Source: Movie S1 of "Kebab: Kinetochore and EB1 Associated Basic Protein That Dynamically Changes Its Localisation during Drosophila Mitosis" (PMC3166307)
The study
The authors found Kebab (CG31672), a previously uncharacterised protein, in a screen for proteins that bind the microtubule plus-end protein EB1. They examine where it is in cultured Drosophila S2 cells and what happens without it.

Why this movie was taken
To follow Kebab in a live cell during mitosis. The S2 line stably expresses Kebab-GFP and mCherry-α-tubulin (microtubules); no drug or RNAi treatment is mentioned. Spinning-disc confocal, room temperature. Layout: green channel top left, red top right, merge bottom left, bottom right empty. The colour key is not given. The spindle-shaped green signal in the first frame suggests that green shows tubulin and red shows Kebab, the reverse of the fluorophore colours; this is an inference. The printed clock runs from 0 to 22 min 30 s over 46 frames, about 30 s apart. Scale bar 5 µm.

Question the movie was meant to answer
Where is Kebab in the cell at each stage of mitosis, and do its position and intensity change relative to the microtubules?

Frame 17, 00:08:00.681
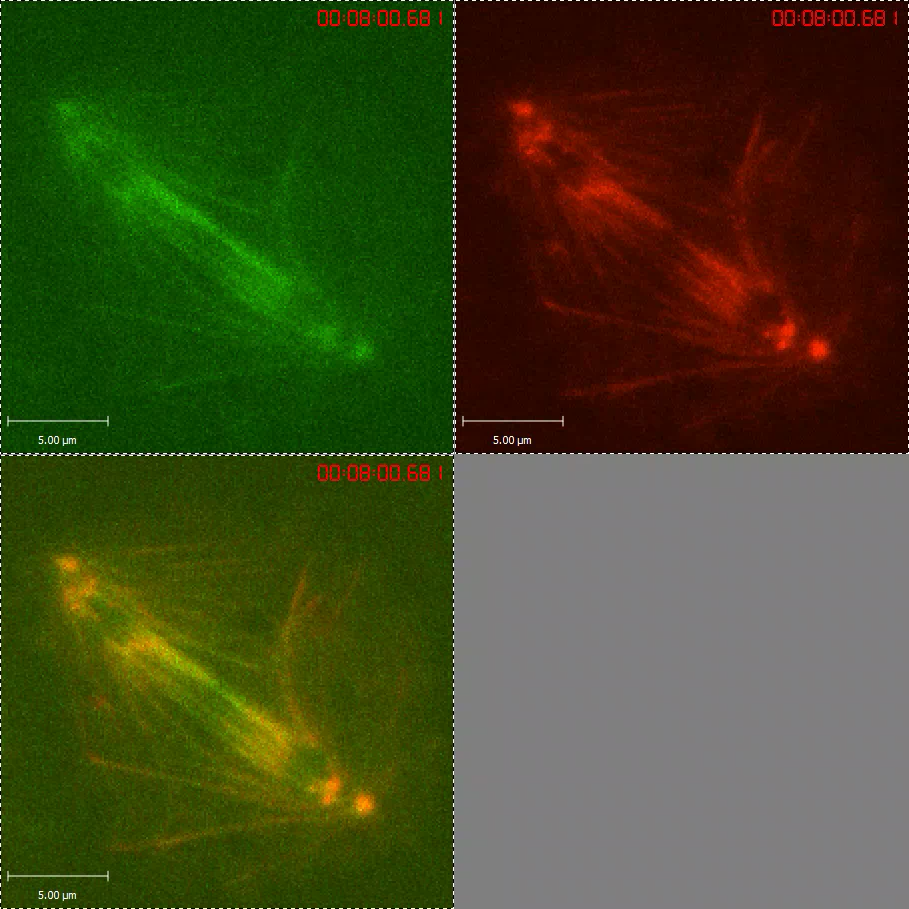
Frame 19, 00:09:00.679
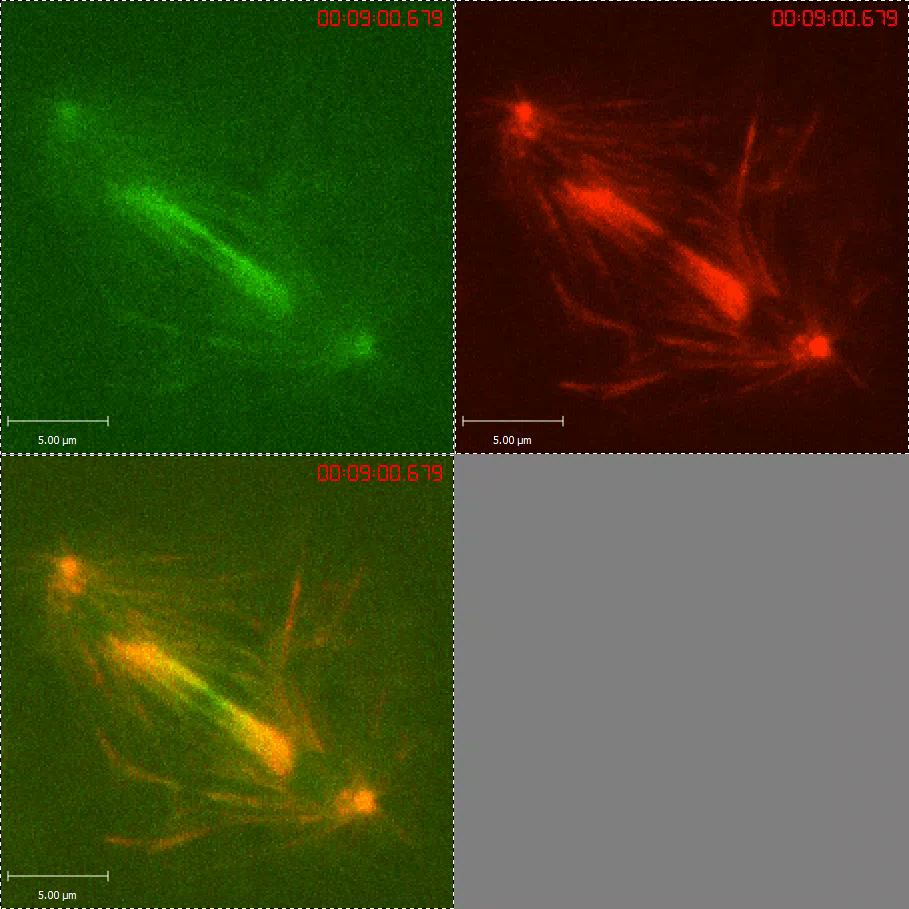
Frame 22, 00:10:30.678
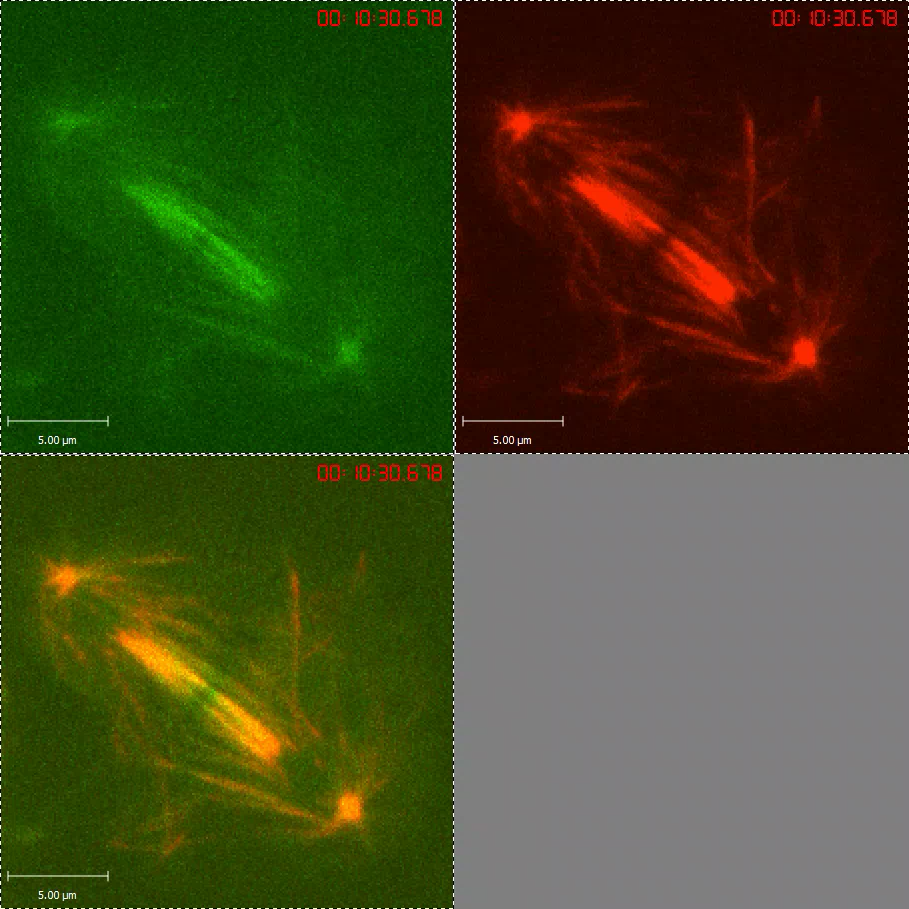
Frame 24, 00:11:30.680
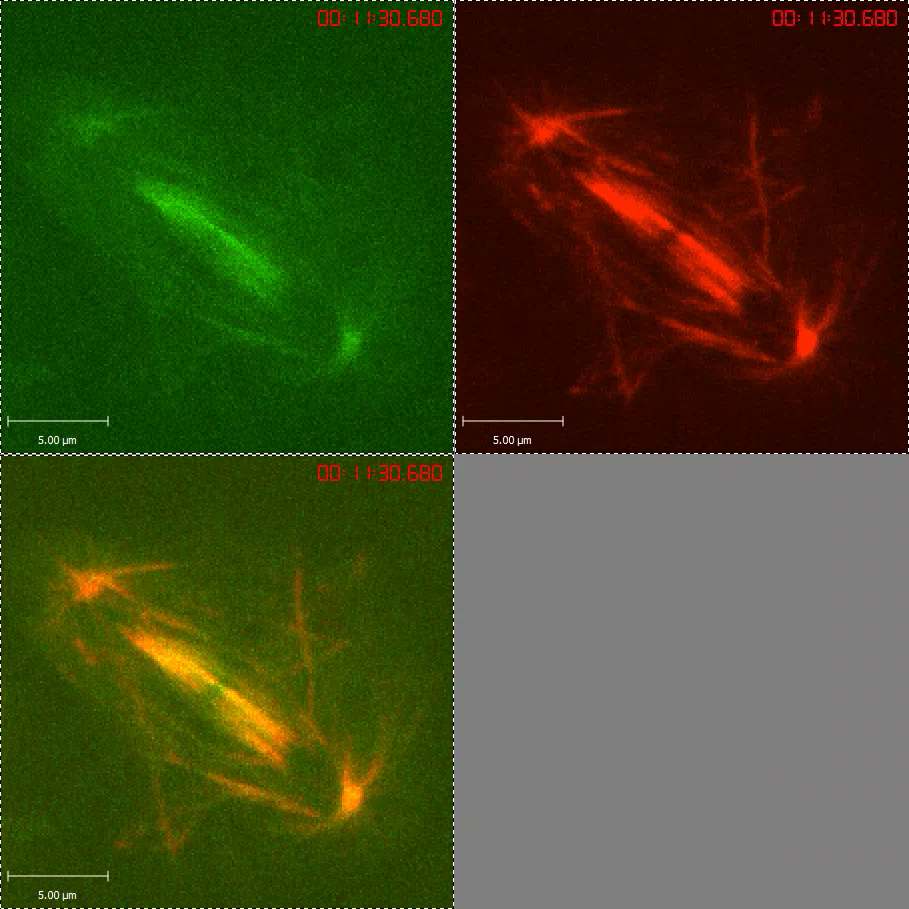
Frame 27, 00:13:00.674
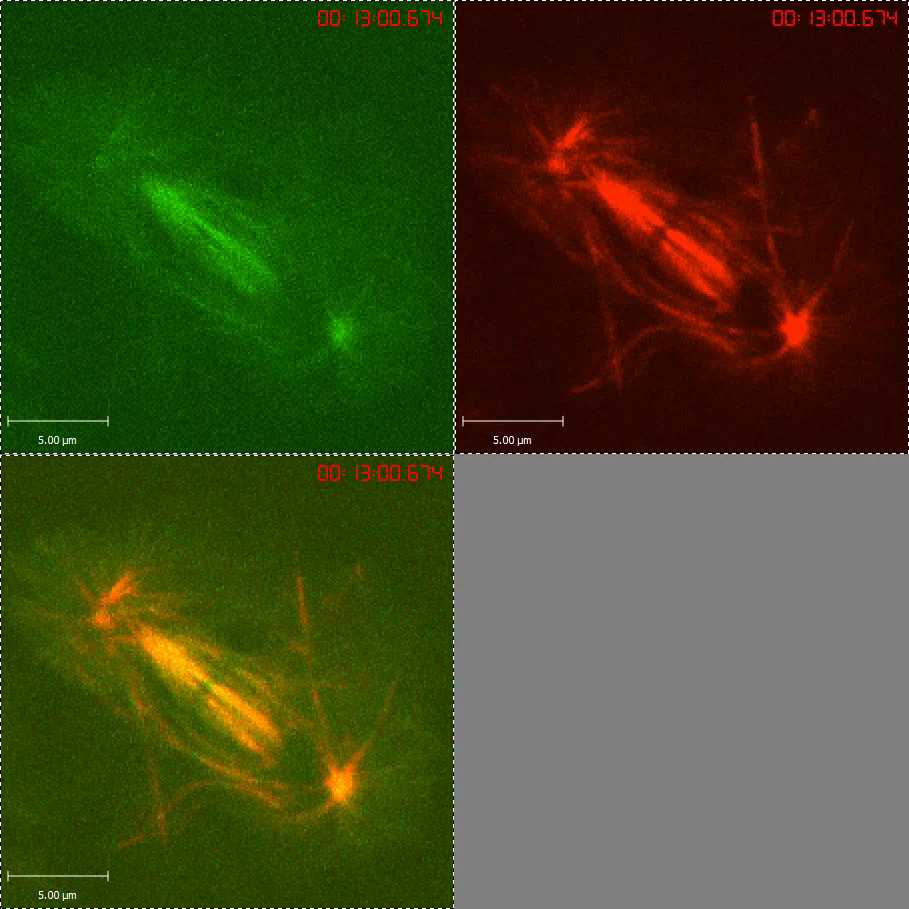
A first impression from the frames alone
Kebab leaves a narrow equatorial gap on the central spindle although tubulin crosses it. Seen: Kebab is strong on both half-bundles but drops at the equator. At frame 17 tubulin dips nearly as much. By frames 19-25 the Kebab drop is clearly deeper than the tubulin drop. The gap sharpens and narrows, survives splaying, compression and re-elongation, and becomes shallow at frames 43-44, where bright signal is clipped. Established: antiparallel plus ends overlap here and crosslinkers such as PRC1/Feo are dense. EB1 partners might be expected here rather than excluded. Inference: crosslinkers or overlap geometry block Kebab, or Kebab prefers lattice away from plus ends.

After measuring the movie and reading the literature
Kebab avoids the middle of one telophase spindle
In the one dividing cell filmed, Kebab coats both halves of the microtubule bundle left between the separated chromosomes but is clearly reduced in a narrow strip at the middle, more than the microtubules themselves are; the paper's own figures already draw this strip, and its cause is untested.

The cause is untested: no midzone marker, no Feo depletion, no raw data, and one live cell. What follows concerns whether the gap exists. 

When the chromosomes of this S2 cell have separated, Kebab loads onto the microtubules left between them as two bright bars, divided at the equator. The tubulin bundle continues across, only somewhat weaker. In frame 21 Kebab drops 69% and tubulin 26%; the Kebab/tubulin ratio is 0.42 of its flanks, against 0.91-1.13 at off-centre positions. The equatorial ratio is outside the off-centre range in 28 of 30 frames, and again in 28 of 30 with background taken beside the bundle. Frames 43 and 44 fail both times, where clipping is one contributor; several others pass narrowly. 

Other results weaken the case. Only 74 of 91 separate bundle-frames show the reduction, in a test without a null. Pixels elsewhere with equal tubulin carry more Kebab early, but late in the movie the gap often falls within their range. Raising Kebab values to the power 0.5 leaves only 10 of 30 frames outside the null, so a strong, undocumented contrast stretch could account for much of the excess over tubulin, though not for the gap itself. The gap position was chosen on Kebab, which favours a dip. 

The first reader was right about the gap but wrong that tubulin dips nearly as much at frame 17 (0.22-0.25 against 0.45-0.50). The gap is about 1 µm wide at first and later mostly 0.5-0.75 µm, not steadily narrowing and near the optical limit. 

Inferred: Kebab binds lattice outside the crowded plus-end overlap (about 50%). Loading of the newest polymer last (about 30%) fits the early filling as well. The supposed surprise, that an EB1 partner should be enriched here, is weak: Kebab localisation does not need EB1 binding, and EB1 is itself excluded from the human telophase midzone. 

The source paper already shows the gap: its kymograph of this cell has a dark central line, and its diagram separates the two spindle blocks by a white strip. A fixed cell shows it too, with tubulin also gapped, as antibodies enter overlaps poorly. The text does not mention it. Flanking is familiar from Asp in S2 cells, although Asp sits further out. What remains new is the tubulin normalisation in a single cell: a real, modest feature already in print as a drawing.

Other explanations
1. Loading from the outer parts of the half-bundles, newest polymer last (about 30%, inferred). For: broad V at f17-21 that narrows. Against: a sharp gap persists for many minutes, and narrowing is not monotonic. May coexist with crowding. 
2. Fewer microtubules at the equator, with tubulin haze hiding it (about 10% as full cause). It explains a part: tubulin drops by up to 33%. Against: removing local side background keeps 28 of 30 frames outside the null. 
3. Display contrast (about 7%). Raising Kebab values to the power 0.7 leaves 23 of 30 frames outside the null, but 0.5 leaves only 10 of 30. A strong nonlinear stretch of Kebab alone could therefore produce much of the excess over tubulin; none is documented and raw data are not available. It could not create the gap itself. 
4. Saturation: it reduces the dip and probably contributes to the shallow f43-44; rejected as cause of the gap. 
5. GFP quenched or hidden in dense material (under 5%, untested). Polo::GFP is visible at the S2 midzone. 
6. Antibody exclusion: not applicable to live GFP; it may apply to Figure 2D.

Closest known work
Nearest: PMC3166307 (opened, source): the same gap in the same cell, plotted and diagrammed. Left as new: only the normalisation to tubulin, in one cell. 
PMC10047693 (opened, passages; review): Asp flanks the telophase central spindle in S2 cells and ASPM is absent from the midbody. Differs: minus-end protein at the bundle extremities; Kebab reaches within about 0.3 µm of the equator. 
PMC8500333 (opened, passages): EB1 excluded from the human telophase midzone. Differs: growing-end marker, species. 
PMC3080273 (opened, passages): EB1 in S2 anaphase B shifts partly toward the equator; opposite tendency, earlier stage. 
PMC1894651 (opened, passages): Polo::GFP in S2 concentrates at the midzone through Feo/Klp3A; opposite pattern. 
PMC6043910 (opened, passages): overlaps resist antibody staining; bears on Figure 2D only. 
PMC6616649, PMC9018073, PMC10634869, PMC3841192: abstracts only.

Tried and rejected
The automatic axis lost the gap before f17 and wandered in f34-46; those values are not used. A gap-following search drifted to 60-72 degrees around f37-42; a check repeats it with 34-50 degrees. Gap positions were chosen on Kebab, which biases the Kebab dip downward; off-centre null positions were not optimised the same way. Per-bundle counts share this bias and have no null. Bootstrap intervals use correlated pixel rows and are too narrow. Figure 2D was not measured: small image, unknown scaling.

